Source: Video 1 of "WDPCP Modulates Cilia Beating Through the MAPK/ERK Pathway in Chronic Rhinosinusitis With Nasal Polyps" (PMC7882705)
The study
The authors use human sinus and nasal polyp tissue removed at surgery, and primary human sinonasal epithelial cells grown at an air-liquid interface, to ask whether WDPCP, a planar cell polarity effector, and the MAPK/ERK pathway have a role in cilia beating and mitochondria.

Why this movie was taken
It is the control-tissue example for the cilia beating measurements; a companion movie shows nasal polyp tissue. The sample is mucosa from a control subject without sinonasal inflammation (control mucosa in the study came from the ethmoid sinus). Clinical samples were filmed within 30 min of collection, at 25°C and 70–80% humidity. Single greyscale view; no fluorescent marker or stain is mentioned for these recordings. The camera captured 100 frames per second, each recording lasting 15 s; the file has 256 frames, and whether it keeps the original frame rate is not stated. No clock or scale bar.

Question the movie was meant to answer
Is there cilia beating in control mucosa, and if so, where, how fast and how regular is it?

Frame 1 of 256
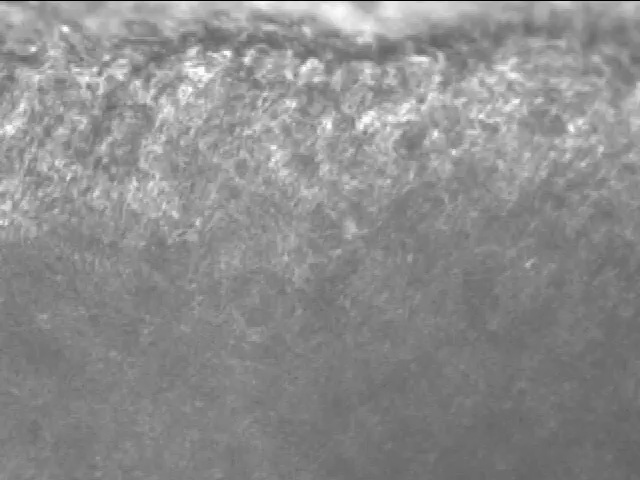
This is living ethmoid-type sinus mucosa, whose pseudostratified epithelium normally combines multiciliated cells, mucus-secreting goblet cells and basal progenitors. In airway epithelium generally, each multiciliated cell carries some 200 motile cilia. Their axonemal dyneins burn ATP, much of it supplied by mitochondria packed beneath the apical surface, to slide microtubule doublets and bend the shaft in a fast power stroke and a slower recovery stroke. Planar cell polarity proteins align the basal bodies so that neighbouring cilia push mucus the same way; WDPCP, a polarity effector, also supports ciliogenesis. The recording asks whether uninflamed tissue beats, and where, how fast and how regularly, as the reference for polyp tissue. At 25°C, beating should be slower than at body temperature.

The tissue keeps a thick, finely textured band along its edge, with bright and dark mottling that probably comes from refractile cell apices and overlapping cilia, though mucus could add to it. Short, roughly parallel streaks at the band's inner margin could be cilia tufts, but no single shaft is resolved without a label. The smoother region beyond is either out-of-focus tissue or fluid. One still cannot show beating; rhythmic local changes in this texture, rather than whole-tissue drift, would be the evidence.

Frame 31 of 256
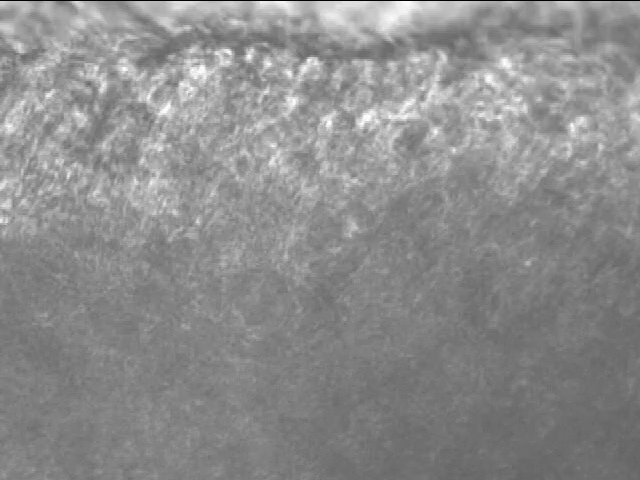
The epithelium's surface is probably being worked by beating cilia. Most of the band's texture persists from frame to frame, but local patches brighten and dim in place, most strongly along the free edge. A rounded refractile cell apex or cilia tuft just under the middle of the edge peaks near frame 18 and then dims, as expected if dynein-driven bending changes how cilia refract light. The whole specimen also drifts toward the free edge by about 0.4% of the field height, too slowly and uniformly to cause these local changes.

Just beyond the edge near the groove, dark oblique strands and pale material glide along the border by about 1.5% of the field width, toward the opposite end, while the tissue beneath hardly moves that way. This is probably mucus or fluid-borne material carried by cilia, although bulk flow of the bathing fluid could also move it.

Airway cilia near 25°C typically beat at several hertz, about 10–20 frames per cycle if the original 100 frames per second is kept. This interval could hold only one to three beats, so it cannot establish rhythm.

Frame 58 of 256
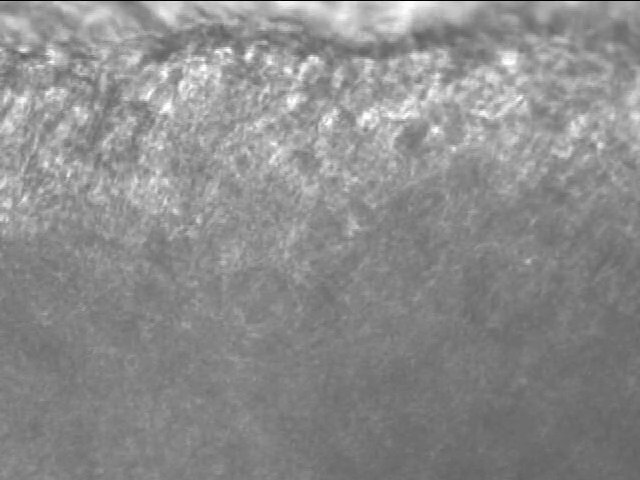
The ciliated surface is now repeating its changes, which strengthens the case for beating. The refractile tuft under mid-edge dims to about frame 36 and is bright again near 47, some 29 frames after its first peak. A second patch toward the end opposite the groove peaks near 35 and 54, so neighbouring tufts are not in step. Texture elsewhere in the band mostly persists, placing the strongest motion at particular tufts and along the border.

Material beyond the edge near the groove keeps gliding toward the opposite end, by about another 2% of the field width, well ahead of the tissue's slight drift. Faster fronts also sweep along the mid-edge in that direction, one near frame 49. They could be power strokes, or a wave passing along a row of cilia, and the shared direction fits ciliary transport of mucus.

The streaks near the groove keep a shared slant, but surface folds could look the same. Toward the opposite end a refractile spot brightens through about frame 56, perhaps an apex or mucus changing tilt or focus. With one or two cycles per patch, regularity is still open.

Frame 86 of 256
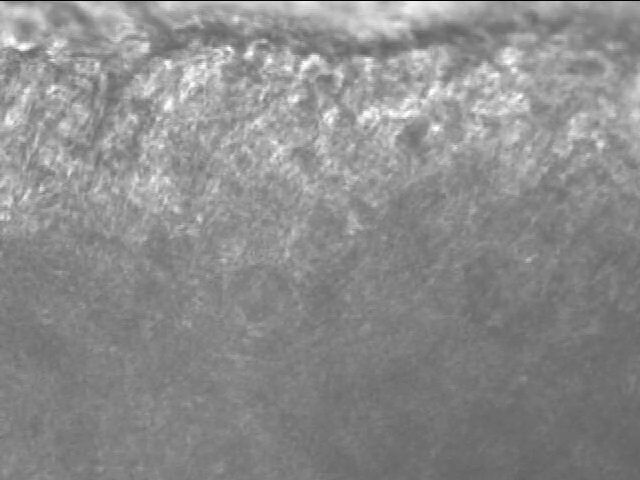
The epithelium continues to beat, and a similar cycle length now appears at several tufts. The mid-edge tuft peaks near frame 71, 24 frames after its last peak; a neighbour slightly deeper peaks near 76, 25 frames after its own; the patch toward the opposite end peaks near 80. Similar periods with different timing suggest separate cells beating at related rates without sharing a phase. If 100 frames per second is kept, about 24 frames per cycle means roughly 4 beats per second.

Material beyond the border near the groove goes on gliding toward the opposite end, about 1.5% of the field width in this interval, while the tissue drifts only slightly. As pale material leaves the groove's outer end, a dark curved boundary between groove and fringe becomes visible, largely in place by about frame 81. Mucus clearing from over the surface would produce this, but a shift in focus could contribute.

The refractile spot toward the opposite end stays bright, with only slight dimming. Rate is now suggested by several patches; too few cycles have passed to judge regularity.

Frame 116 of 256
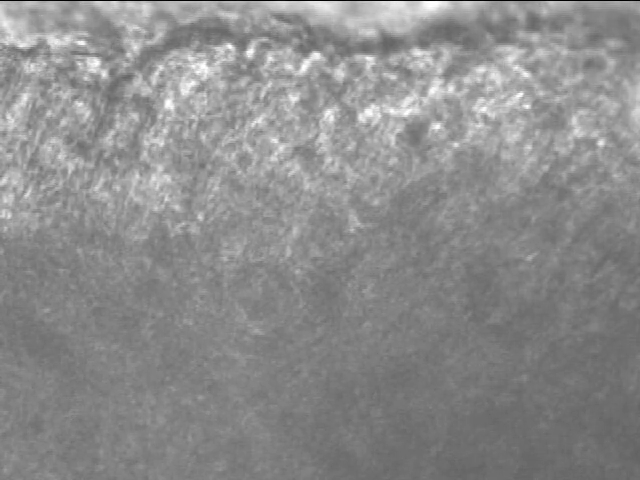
The ciliated border keeps beating while the surface layer over the groove is slowly rearranged. The mid-edge tuft peaks again near frame 95, 24 frames after its last peak; its deeper neighbour peaks near 99 and the patch toward the opposite end near 101. Each is repeating on its own timing, at about four beats per second if 100 frames per second is kept.

The dark curved boundary joining groove and fringe, already visible at the start, grows darker and is most continuous near frame 106. A refractile patch on the groove's other flank brightens between about frames 101 and 116. Pale material beyond the edge continues toward the opposite end at roughly 0.2–0.3 px per frame relative to the tissue, so the boundary is probably being uncovered as mucus moves past, rather than forming in the tissue. A cilia clump coming into focus could look similar.

The deeper landmarks share only the slow drift of the whole specimen. The slanted streaks near the groove keep their tilt. Fast fronts along the mid-edge still run the same way as the transported material, as expected if strokes are aligned there.

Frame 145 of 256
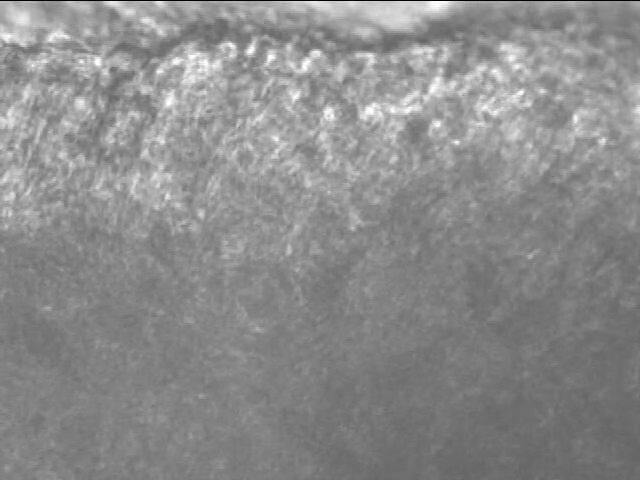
The ciliated border keeps a fairly regular local beat, while the slower arrangement at the groove partly reverses. The mid-edge tuft peaks near frames 120 and 144, continuing intervals of 24–25 frames, and its deeper neighbour peaks near 123. That steadiness points to a repeating ciliary cycle in these places, although no single shaft is followed through a stroke. The patch toward the opposite end peaks near 125, again close to its usual interval.

The dark curved boundary joining groove and fringe persists through about frame 135, then is interrupted by about 141–146 as paler material lies across the groove's outer end. The refractile patch on the groove's other flank dims modestly. Because material beyond the edge is still creeping toward the opposite end, another piece of mucus passing over the groove is a simple explanation; a mucus film or cilia clump held at the site is another.

At the fringe beside the groove, a fast front runs in the transport direction near frame 115 and another near 144. They may be successive strokes or waves there. The slanted streaks keep their common tilt.

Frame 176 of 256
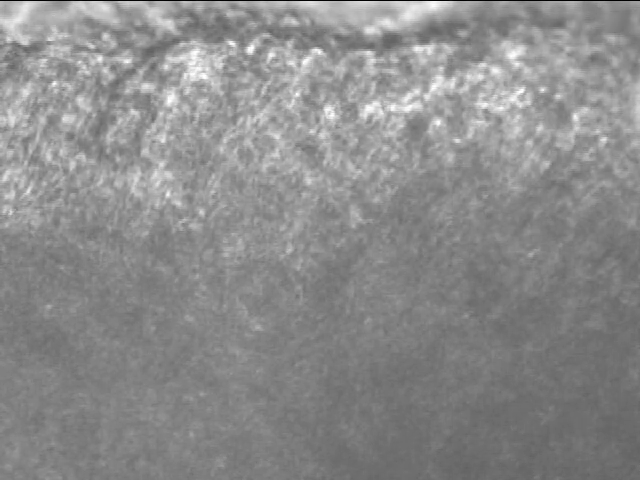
The ciliated border keeps beating, and neighbouring tufts now show that they keep separate clocks. The mid-edge tuft peaks near frame 170, 26 frames after its last; the patch toward the opposite end peaks near 148 and 169 and has come nearly into step with it, after trailing by about nine frames around frame 71. Slightly different periods sliding past each other explain this better than a shared shake or a shared beat.

The dark boundary at the groove closes partly by about frame 156, opens again near 166 and is continuous by 176. Its return does not require a tethered structure, because pale material is still passing along the border and could cover and uncover the same gap. A mucus strand anchored there remains possible, and small focus changes could contribute. Movement along the edge is now slowing, to about 0.1–0.2 px per frame.

Beside the groove, one refractile spot fades while a neighbour slightly deeper brightens from about frame 161. Both are visible together midway, so two apices or tufts probably change their refraction, rather than one particle moving.

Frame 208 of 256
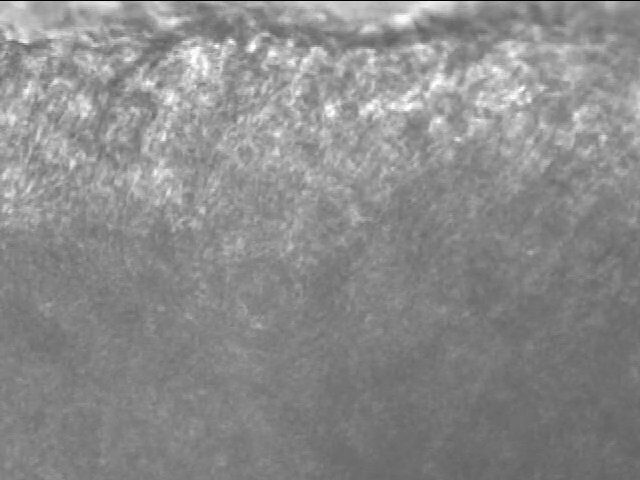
The tufts continue beating while transport beyond the groove end of the border nearly stops. The mid-edge tuft peaks near frame 195, 25 frames after its last peak, and the patch toward the opposite end near 194. Their present agreement follows a gradual slide in phase, so it need not mean that the cells are coupled.

At the fringe near the groove a fast front again runs toward the opposite end around frame 194, and the mid-edge shows others near 177 and 197. Thus stroke-like motion persists although the material beyond the edge is now almost stationary relative to the tissue. That material may have met the fringe or a mucus strand, lost contact with the cilia, or been moved earlier by bulk flow; the view does not decide.

The dark boundary from groove to fringe stays continuous to frame 208, as expected if little new material now passes over it. Beside the groove a refractile patch builds from about frame 197 and is bright at the end, without a bright source moving into it, so cilia or an apex there probably changed orientation or focus.

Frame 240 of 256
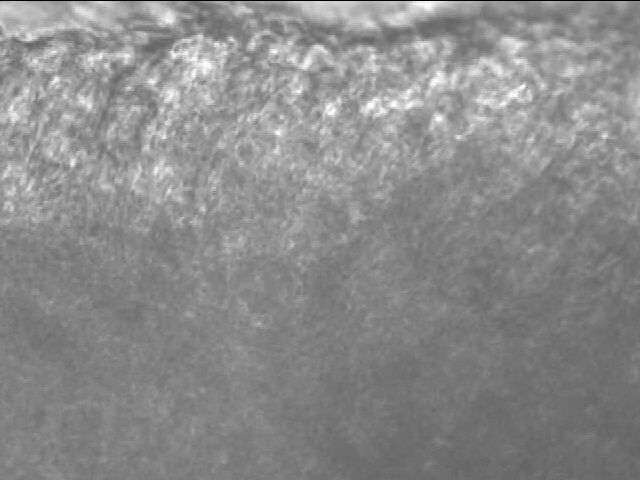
The ciliated border keeps beating above tissue that shares only a slow, whole-specimen drift. The mid-edge tuft peaks near frame 219, 24 frames after its last, and its deeper neighbour near 217. The patch toward the opposite end peaks near 217 and 239, a 22-frame interval. A fast front again passes along the fringe near the groove around frame 222, about 28 frames after the one before, and the mid-edge has one near 220. So the repeating motion continues at several places after material beyond the edge has almost stopped moving.

The refractile patch beside the groove stays bright until about frame 226 and fades through frame 240. A change lasting about 40 frames is longer than the local beat and is better explained by an apex, cilia clump or mucus film changing tilt or focus than by one stroke.

The dark boundary from groove to fringe persists. Short, nearly parallel streaks at the band's inner margin could be aligned cilia, but lateral cell borders could look similar.

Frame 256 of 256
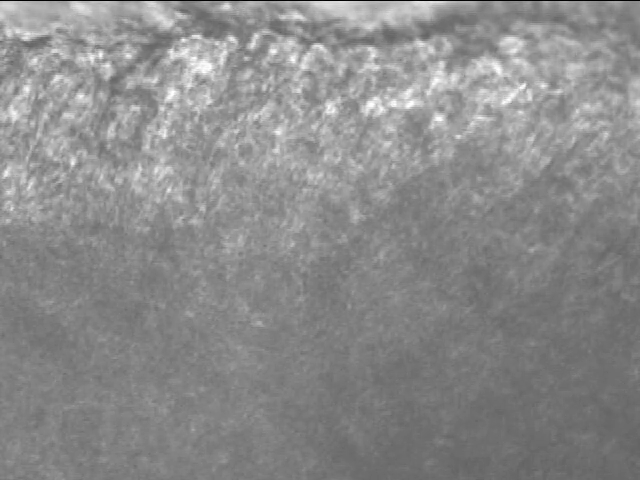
The ciliated border keeps beating to the end, strongest at the free edge and in the outer band. The mid-edge tuft peaks once more near frame 243. Around the groove the dark arch gains contrast from about frame 248 and a refractile spot beside it brightens modestly, probably through a change of tilt, overlying mucus or focus. The inner-margin streaks change little, which suits lateral cell borders at least as well as beating tufts.

Overall, this control mucosa has a local rhythm. The mid-edge tuft peaks ten times, at intervals of 24–29 frames and averaging 25; the patch toward the opposite end averages about 22.5. Their timing slides, so the beat is fairly regular within these places but not synchronised across the field. Many other parts of the band show no clean cycle.

At 100 frames per second this is about 4.0–4.4 beats per second over 2.6 s. If 256 frames instead covered all 15 s, it would be only about 0.7 per second. The faster value is more plausible beside nasal mucosa near 24°C, measured at about 7.5 Hz (PMC10827508), though still lower.

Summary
In airway mucosa generally, dynein-driven, planar-polarised cilia on multiciliated cells move mucus. Here, tufts near the free edge of control mucosa repeatedly brighten and dim in place throughout. The clearest, under mid-edge, peaks ten times between frames 18 and 243, about every 25 frames; a patch toward the end opposite the groove peaks about every 22.5.

Beyond the edge near the groove, pale and dark material glides toward the opposite end until about frame 160, at least 7% of the field width relative to the tissue, then nearly stops. Fast fronts at the fringe, near the groove and mid-edge, run the same way. A dark boundary at the groove is uncovered by about frame 81, interrupted around 141–146 and again near 166, then persists from 176, probably as mucus passes over it.

The whole specimen also drifts steadily toward the free edge by about 3% of the field height. The smooth region shares this drift, so it is not local ciliary motion.

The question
Largely answered. Control mucosa beats, most strongly along the free edge and in the outer band. Several patches repeat every 22–25 frames: about 4.0–4.4 Hz at 100 frames per second, or about 0.7 Hz if the file spreads 256 frames over 15 s. The first is more plausible; nasal mucosa near 24°C was measured at about 7.5 Hz (PMC10827508).

The best tuft is regular, with intervals of 24–29 frames. Neighbours differ slightly in period and slide in phase, so the field is not synchronised, and many places show no clean cycle. No single shaft is followed through a whole stroke. The companion polyp movie has local rhythms near 23 frames, so this pair of movies does not by itself show slower beating in polyp.

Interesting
1. Fast fronts and slow material near the groove move in the same direction. Polarised strokes driving mucus would explain it. Confidence in direction is moderate, in cause low to moderate; bathing-fluid flow is an alternative. Add tracer beads, with and without a dynein inhibitor, and stain basal feet for orientation.

2. Material beyond the groove stops advancing after about frame 160 although beating continues. A mucus strand caught at the fringe, or lost contact with cilia, could do this. Confidence in the slowing is moderate, in cause low. Label mucin and image several focal planes.

3. Tufts beat at slightly different rates, and two slide into near-step by frames 169–170. Confidence is fairly high for these two, low for the whole tissue. Longer recordings with known timing could test whether neighbours ever lock into metachronal waves.

